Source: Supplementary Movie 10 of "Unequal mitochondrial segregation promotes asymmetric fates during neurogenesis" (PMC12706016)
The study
The authors film progenitors dividing in the chick embryonic spinal neuroepithelium, measure how mitochondria are shared between the two sister cells, and find out what each sister becomes. In some experiments a ligand-controlled system (CatchFire) links mitochondria to a kinesin during mitosis.

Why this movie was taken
It is an example of the fate-assignment method, live tracking then fixation and staining. Chick neural tube, about embryonic day 2.25, seen en face in culture, electroporated with membrane-GFP and H2B-GFP (both white; H2B marks chromatin) and CatchFire components. Whether ligand was given to this pair is unsure. Left panel: the pair soon after division; sister A has a cyan dot, sister B a magenta dot. Next column: A (top) and B (bottom) followed live in separate focal planes, depth printed in µm. Then the same cells found again after fixation, then immunostaining for phosphorylated Rb (pRb, magenta), used to tell cycling progenitors from neurons; white outlines mark the tracked cells. Asterisks: neighbouring cells used to match live and fixed images. Clock in minutes; companion movies used 3 min intervals for 1 h, then 10 or 15 min. No scale bar visible.

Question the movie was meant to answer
Where does each sister go after division, and what is its pRb status at the end of tracking?

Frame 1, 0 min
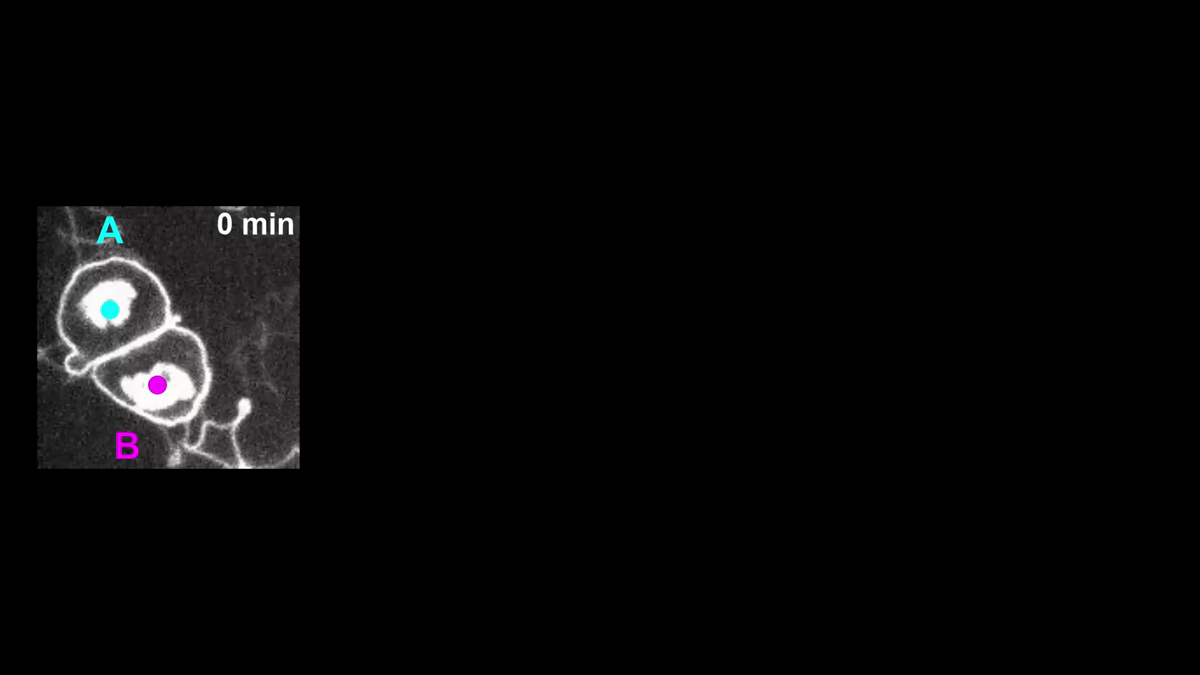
The spinal neuroepithelium is a pseudostratified sheet of progenitors that each span from the apical (ventricular) surface to the basal side. In such tissue, nuclei move with the cell cycle: they replicate DNA away from the apical surface, return there to divide, and the daughters then move basally. In chick spinal cord, some progenitors lack detectable pRb in early G1 (PMC12852696). A daughter that re-enters the cycle regains it when CDKs phosphorylate Rb, whereas one that differentiates as a neuron does not. The study asks whether the mitochondria each sister inherits influence that choice, but no mitochondrial marker is shown here, so this movie addresses only where the sisters go and their pRb status.

The pair has just finished, or nearly finished, dividing. Membrane-GFP outlines two rounded cells pressed along a straight, continuous interface, so the furrow has closed across this plane; final abscission cannot be judged. H2B-GFP shows one dense, lobed chromatin mass per sister, well inside its membrane, which fits telophase or very early G1, before the nuclei fully decondense and round up. Small membrane protrusions at the ends of the interface are probably remnants of late-mitotic cortical activity. Both sisters lie side by side in one en face plane, as expected of a division within the epithelial plane. A looks slightly larger, but one optical section cannot establish unequal volume. Nothing yet distinguishes their fates.

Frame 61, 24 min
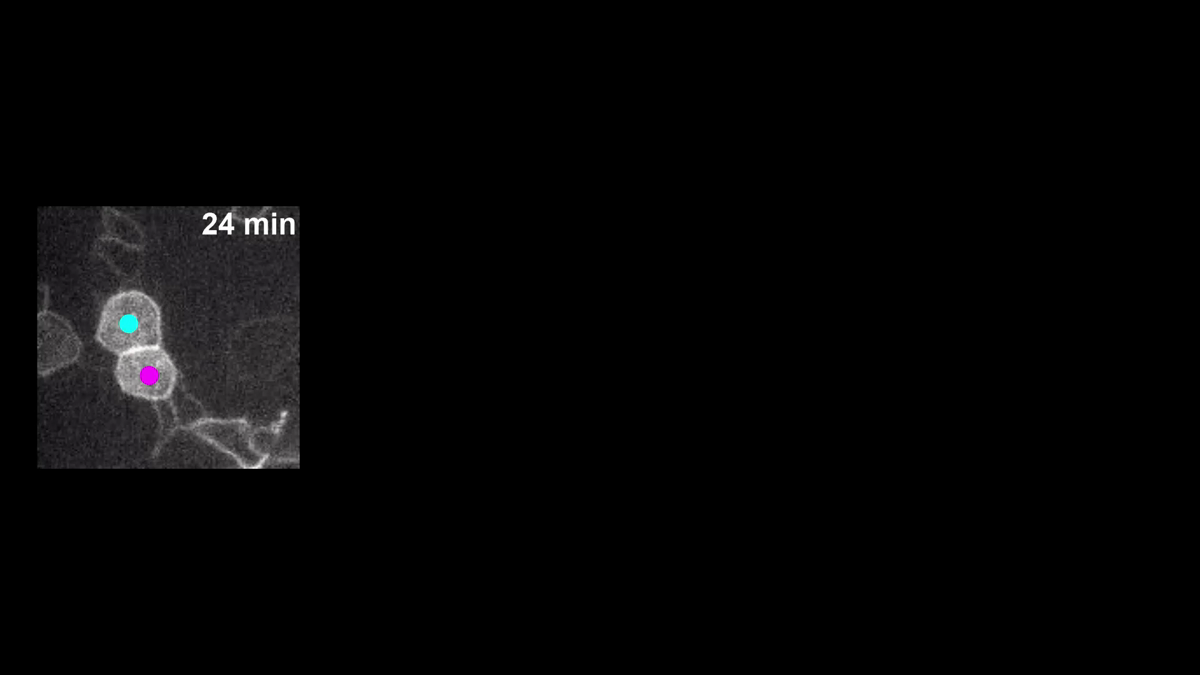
Both sisters leave mitosis and rebuild interphase nuclei, while their bodies change from rounded mitotic cells into slimmer epithelial ones. At 3 min the H2B-GFP chromatin is still compact. By 6 min it is loosening, and B is flattened against A. By 12 min each sister is nearly filled by paler, speckled chromatin, which becomes more even by 24 min. This fits decondensation and nuclear expansion in early G1, supporting the earlier telophase reading. Dimming alone would not show this, because the membranes dim too.

Each profile shrinks mostly between 3 and 12 min, then more slowly; A's ends at about a third of its 3 min area. Loss of mitotic swelling and elongation along the apicobasal axis would both narrow an en face section. The level being cut probably changes as well: by 9 min a neighbour beside A, earlier only thin processes, becomes a broad profile filled with H2B-GFP. If the plane is following the pair, their nuclei are already leaving the level where they divided, and part of the narrowing reflects the new section. The sisters remain in contact, with no clear separation in this plane. B's smaller profile may reflect a different cutting level and says nothing yet about fate.

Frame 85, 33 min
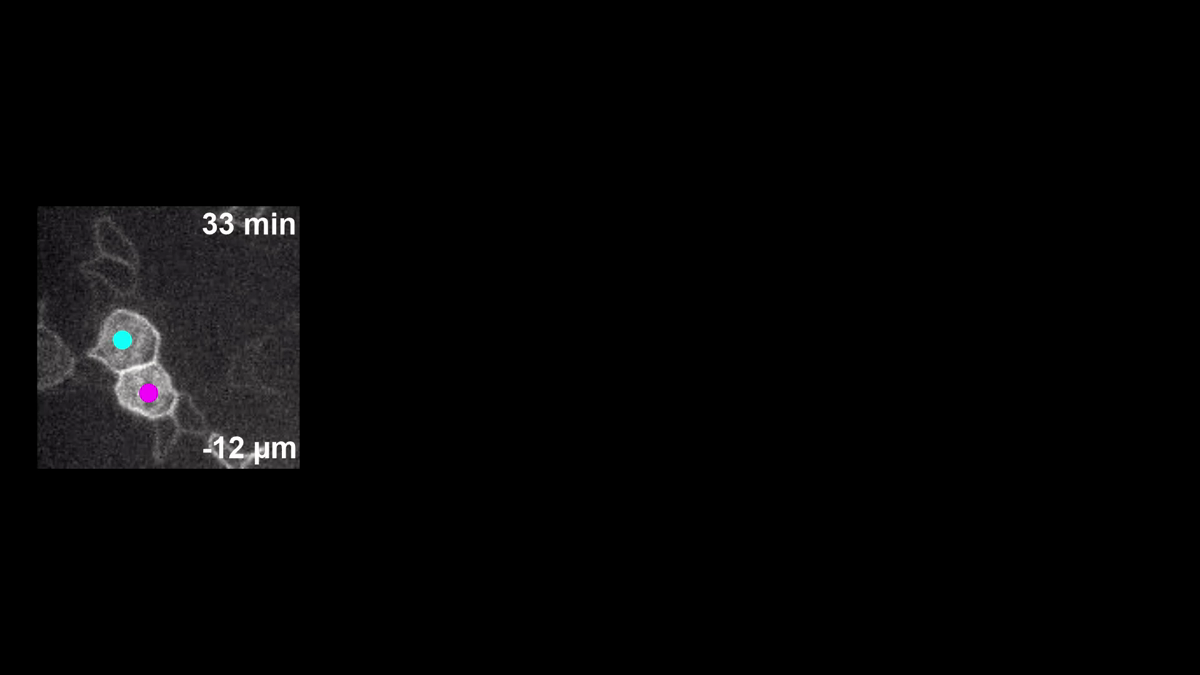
Both sisters continue settling into the epithelium as early G1 cells, and they are probably carrying their nuclei basally together. A depth label of -12 µm now appears, and both nuclei are still cut in this one plane. The label probably counts from the apical surface, because the paper describes planes in its other movies that way: one dividing progenitor there is shown 6 µm below that surface. The pair's nuclei would then lie deeper than a division plane, as expected in the basal phase of interkinetic nuclear migration. The reference is not stated here and the earlier frames carry no depth, so no speed can be derived.

A's rounded outline becomes more angular, drawing out a pointed corner by 33 min, while B stays compact and polygonal. Unlabelled neighbours probably press around softer, post-mitotic cortices, although a deeper section could also expose new corners. The shared interface persists and H2B-GFP still fills each profile diffusely, so the sisters show no divergence in position or nuclear state yet. Their fates remain open.

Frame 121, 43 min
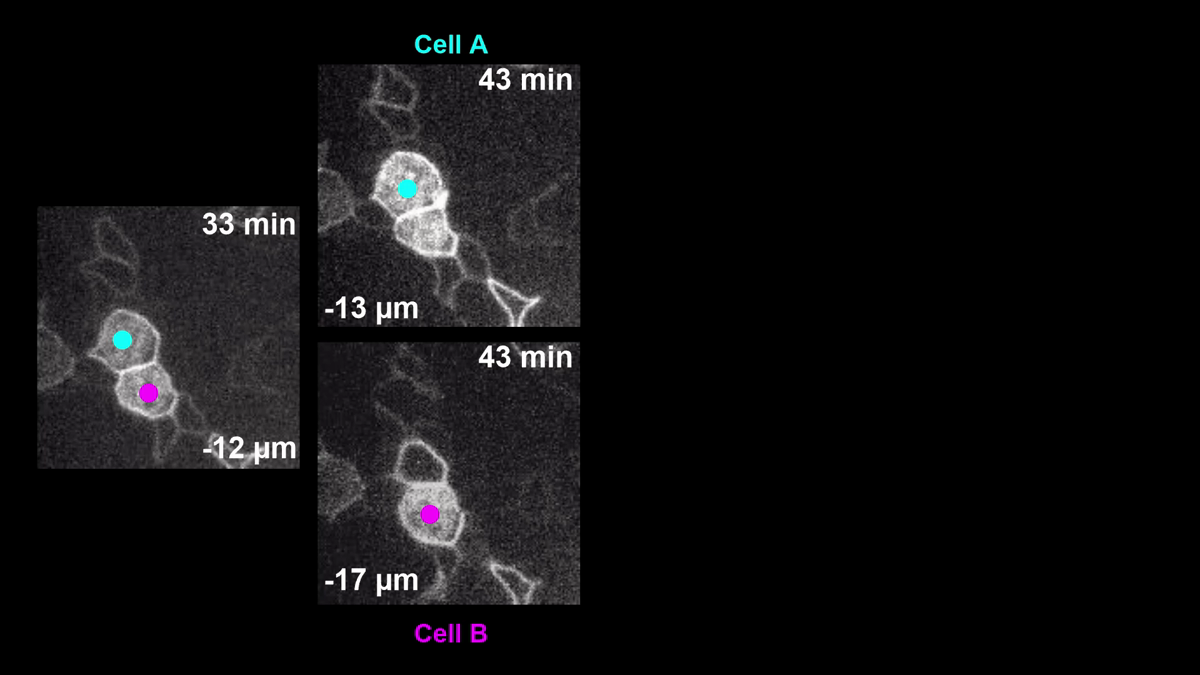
The sisters' nuclei now part in depth, with B's running ahead of A's while the two cell bodies stay in contact. B is followed at -17 µm and A at -13 µm, whereas one plane at -12 µm served both ten minutes earlier. In the deeper plane H2B-GFP fills B, but A is only a membrane outline around a dark interior, so A's nucleus does not reach this level. In the shallower plane A's nucleus is cut broadly, and B still shows chromatin in a smaller profile, probably the upper part of its nucleus.

If more negative means more basal, A's empty profile is cytoplasm extending basally beyond its nucleus, which supports the earlier idea that the cells elongate along the apicobasal axis. B's lead of about 4 µm is less than a nuclear diameter. In other neuroepithelia, basal nuclear movement is variable and partly driven by crowding, so this stagger does not yet predict fate.

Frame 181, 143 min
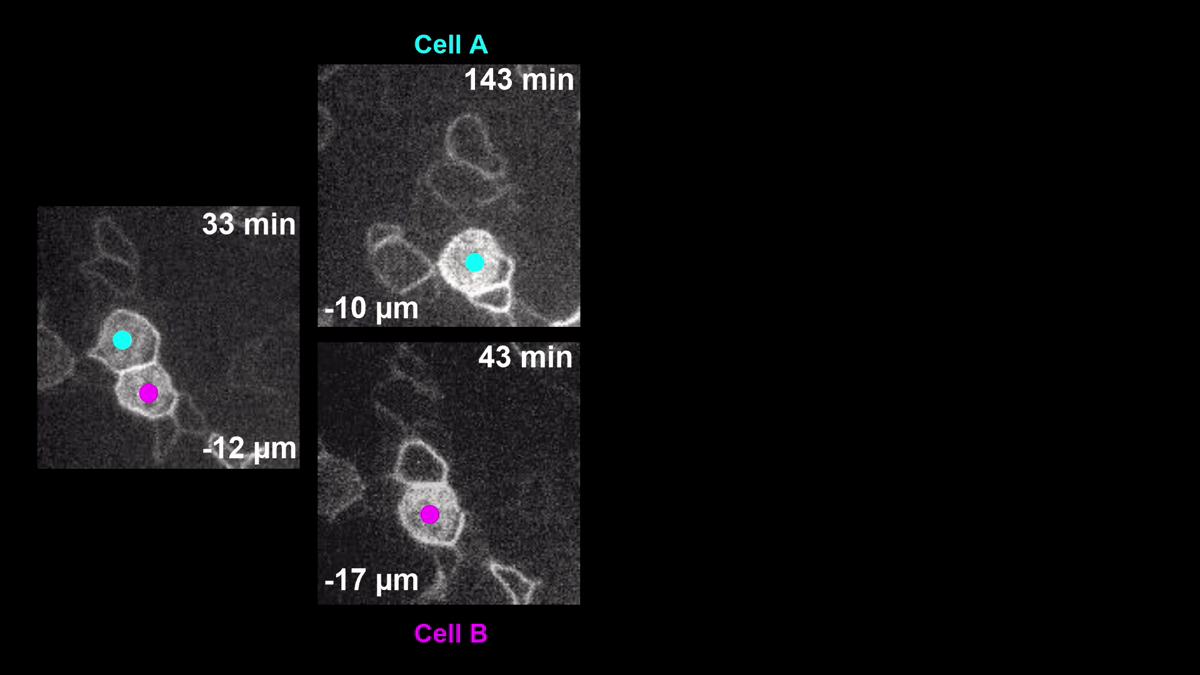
A's nucleus stops descending and even ends slightly shallower, while B's nucleus leaves that level. Between 43 and 53 min, with the plane still at -13 µm, B's chromatin-filled profile beside A becomes a small, dark wedge outlined by membrane. This supports the earlier reading that only the tip of B's nucleus was cut there. If depth runs basally, the wedge is probably B's thin apical process, still touching A through 143 min.

A's nucleus is followed from -13 to -10 µm by 83 min, then stays between -9 and -11 µm. That rise of up to 4 µm is not good evidence of apical return: the neighbours' outlines above A look much the same from 53 to 133 min, so tissue drift or choice of section could account for it. Its H2B-GFP remains broad and speckled, consistent with interphase. In chick spinal cord slices, one sister nucleus can linger near the lumen while the other leaves quickly, and most lingering nuclei whose cycle could be followed re-entered S phase (PMC6051746). A's shallow position is therefore compatible with either fate. B's own panel is held at 43 min, so its later depth is unknown.

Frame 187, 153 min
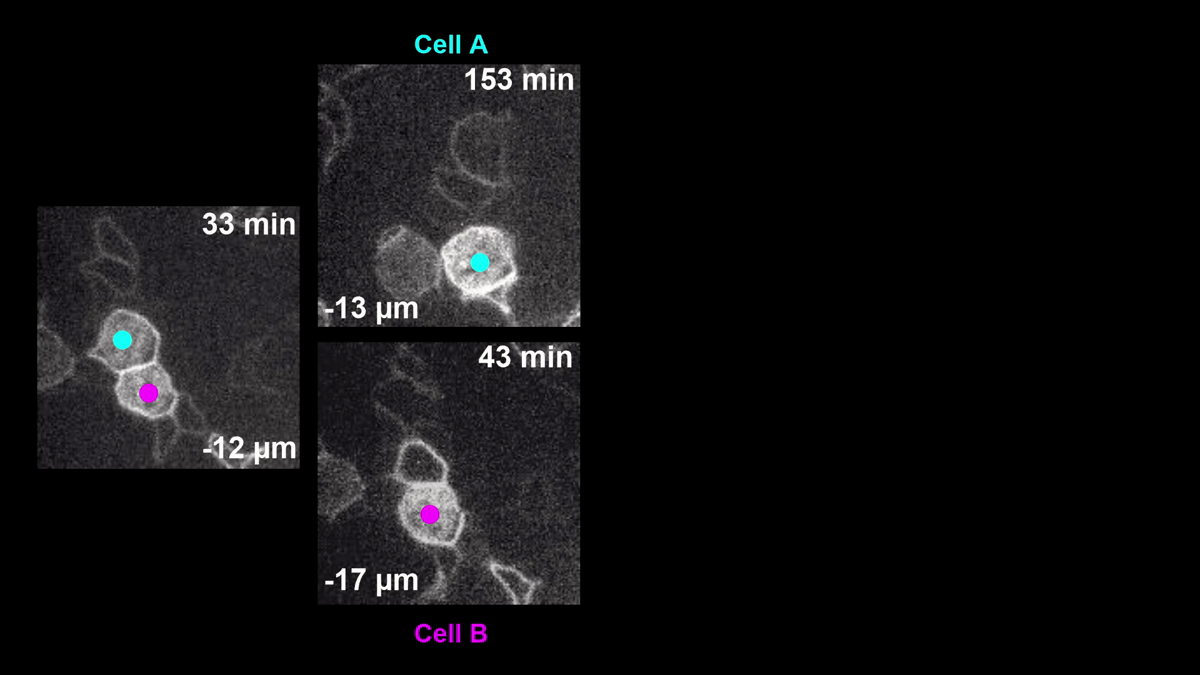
A's nucleus is now followed 3 µm deeper, at -13 µm, and may be starting down again, but this single step does not prove it. Its H2B-GFP still fills a broad, speckled interphase profile with no sign of condensation. The change in neighbours' outlines, including one beside A whose chromatin-filled profile becomes broader and rounder, suggests that the section really cuts another level of the tissue. However, 3 µm is less than a nuclear diameter, so the same stationary nucleus could probably be cut at both depths. Since A was also followed at -13 µm at 43 min, its labelled depth shows no net descent in about 110 min.

The dark, membrane-bound profiles beside A, probably including B's process, shrink to a narrow, tapering remnant. That would fit a thin process above a B nucleus lying deeper still, but their identity is not certain in this plane. B's panel remains at 43 min, and neither sister's fate is settled.

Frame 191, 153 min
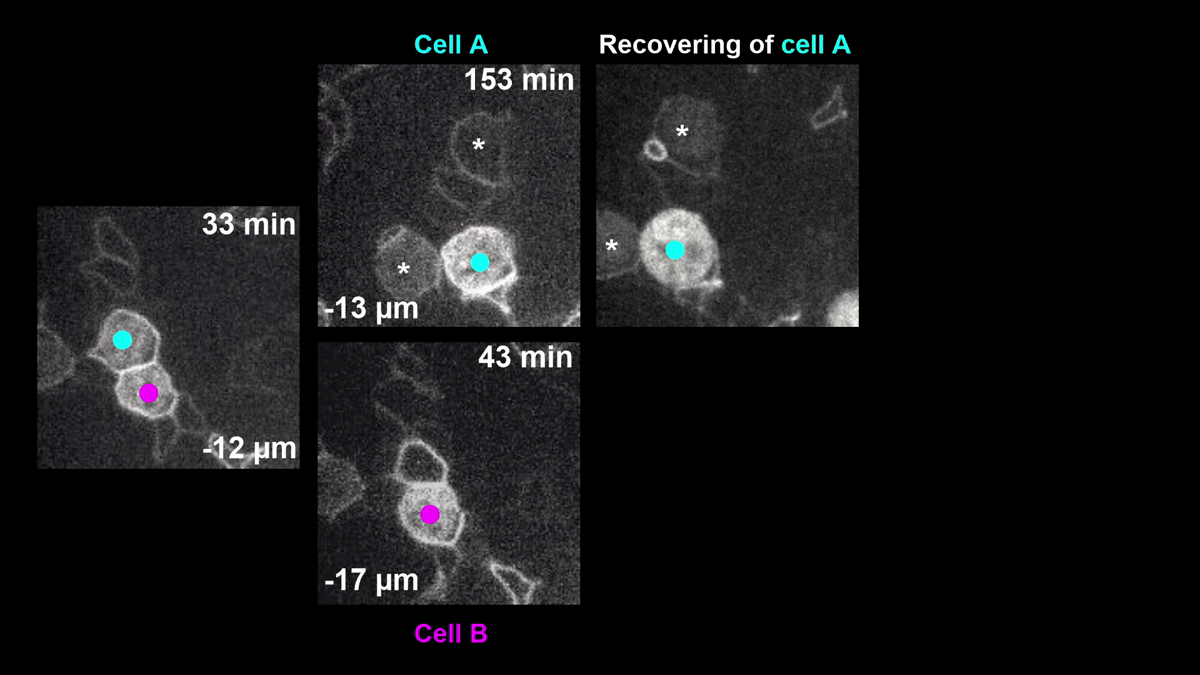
Cell A survives to fixation as an interphase cell in the same local neighbourhood. It still touches one asterisked neighbour and lies at a similar distance and angle from the other, and a thin membrane remnant persists along the same side of A, so the match is convincing. The labelled cells around A have evidently not rearranged much since the last live view.

H2B-GFP fills a large, round nucleus with darker patches, probably nucleoli, and shows neither mitotic condensation nor fragmentation. A has therefore not visibly re-entered mitosis or begun dying. The membrane looks fainter against the chromatin than it did live, but fixation or a different section could cause this.

No time or depth is given for the fixed image, so it cannot settle whether A was descending. B has not yet been recovered, and without pRb staining an interphase nucleus could belong to either a progenitor or a young neuron.

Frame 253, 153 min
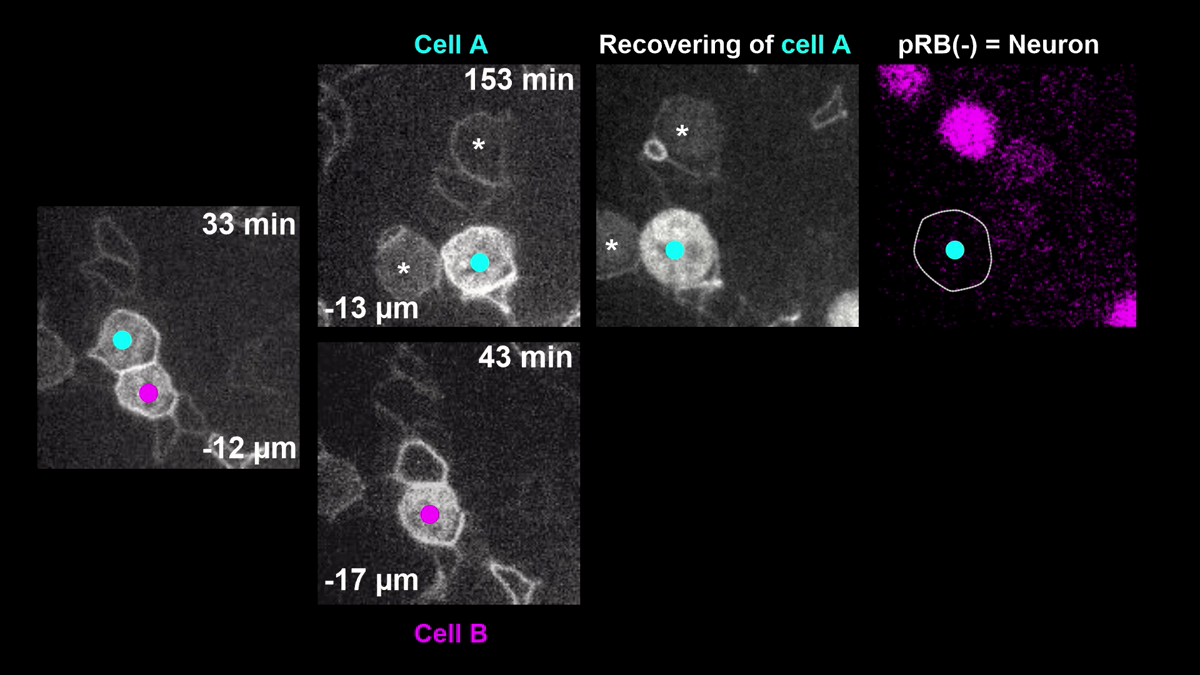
Cell A has no detectable phosphorylated Rb when fixed, so its CDKs have probably not inactivated Rb for another round of DNA replication, and the authors score it as a neuron. The pRb signal inside A's outline is near background, although H2B-GFP showed a full nucleus there. The asterisked neighbour farther from A is strongly pRb-positive, as is a bright H2B-GFP nucleus farther off. The stain therefore worked in this plane. The asterisked neighbour touching A is also dark in the part that lies within the frame, so A is probably not the only negative cell.

A progenitor still early in G1 could also be negative. In chick spinal cord at E3, a synchronous cohort needed 4.5 to 6 h after mitosis before all its progenitors were pRb-positive (PMC12852696), longer than the roughly 2.5 h of tracking here. That time may differ at this younger stage: in a companion movie both sisters of another pair are pRb-positive after 169 min of tracking. The fixation time is shown in neither, so the movie alone cannot exclude early G1. A's fate rests on this stain rather than on its shallow nuclear position, and B's pRb status is still unknown.

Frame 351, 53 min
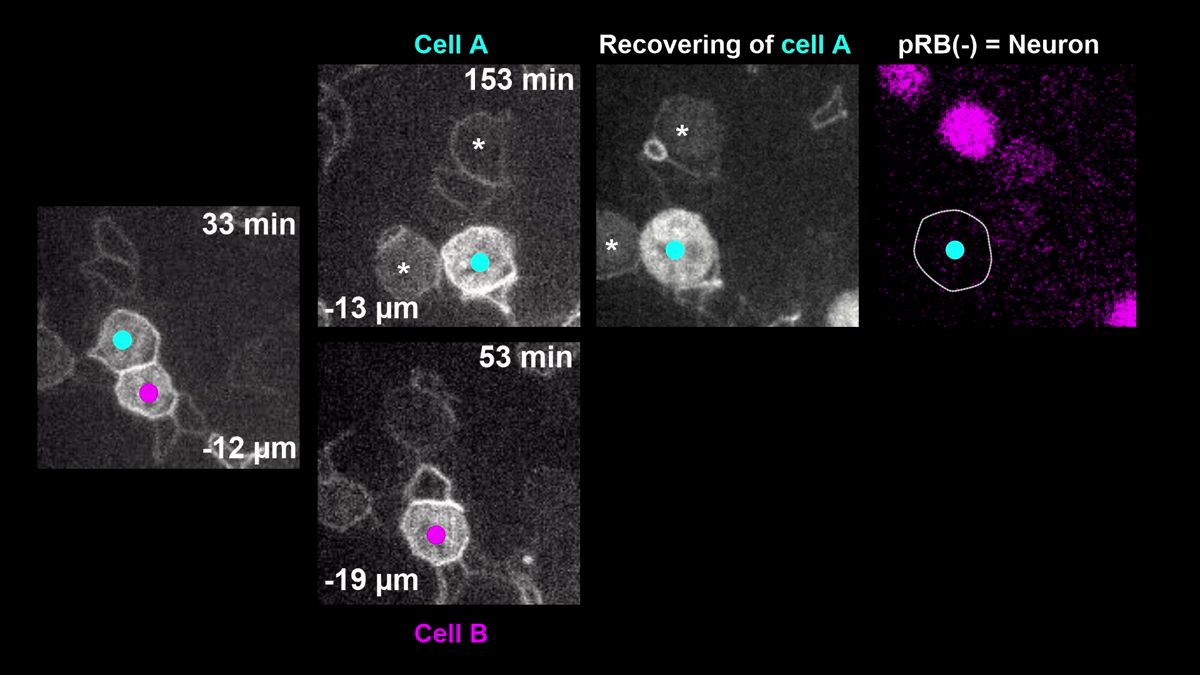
B's nucleus continues away from the level where A's stays, so the sisters separate further in depth within the first hour. The movie has stepped back to follow B: from 43 to 53 min its tracked plane goes from -17 to -19 µm, while A was still at -13 µm at 53 min. The offset thus grows from about 4 to 6 µm, although a 2 µm step is small enough that choice of section could contribute.

At this deeper level B is a rounder profile filled with even, speckled H2B-GFP, as expected of an interphase nucleus. A's profile stays dark inside and shrinks, still pressed against B. This fits A's body tapering into a basal process below its nucleus, mirroring B's thin process beside A in the shallower plane, provided depth runs basally. Both sisters probably remain elongated and in contact while their nuclei take different levels. A's pRb-negative result does not predict B's fate, which is still unknown.

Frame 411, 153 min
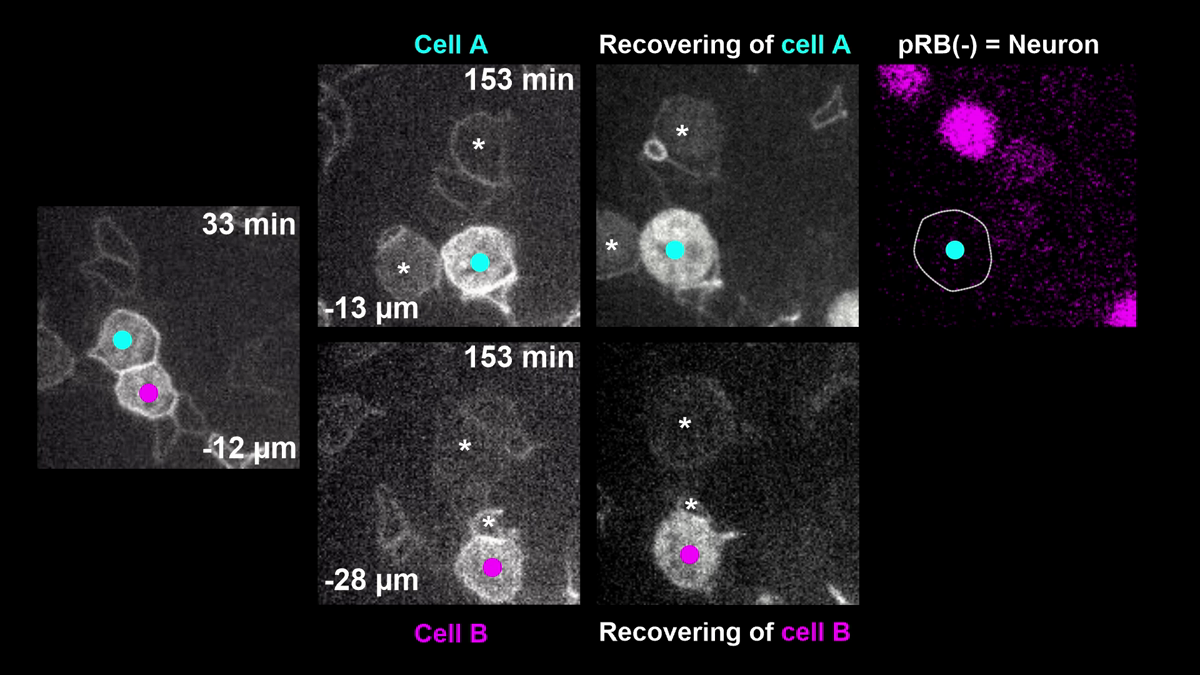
B's nucleus ends well away from A's: its tracked plane reaches -28 µm at 153 min against A's -13 µm, an offset of about 15 µm that choice of section can no longer easily explain. Most of the separation comes early, with the offset growing from about 6 µm at 53 min to 10 µm at 63 min and 13 µm at 83 min. B goes from -19 to -22 µm by 63 min, holds at -22 to -23 µm through 123 min, then moves to -24, -25 and -28 µm. Because A's plane became slightly shallower meanwhile, part of the growing offset is not descent by B unless the tissue drifted. In the last step both planes drop by 3 µm and the offset does not change, so common drift is the simplest reading and the case that A was starting down again is weak.

A's dark profile beside B narrows to a small ring still touching B, supporting a thin basal process if depth runs basally. B's H2B-GFP stays speckled and interphase throughout.

B is then recovered after fixation, still beside the small asterisked profile, probably A's process, and with the larger neighbour beyond it. The match is plausible, but B's pRb status is not yet shown, and depth alone does not assign its fate.

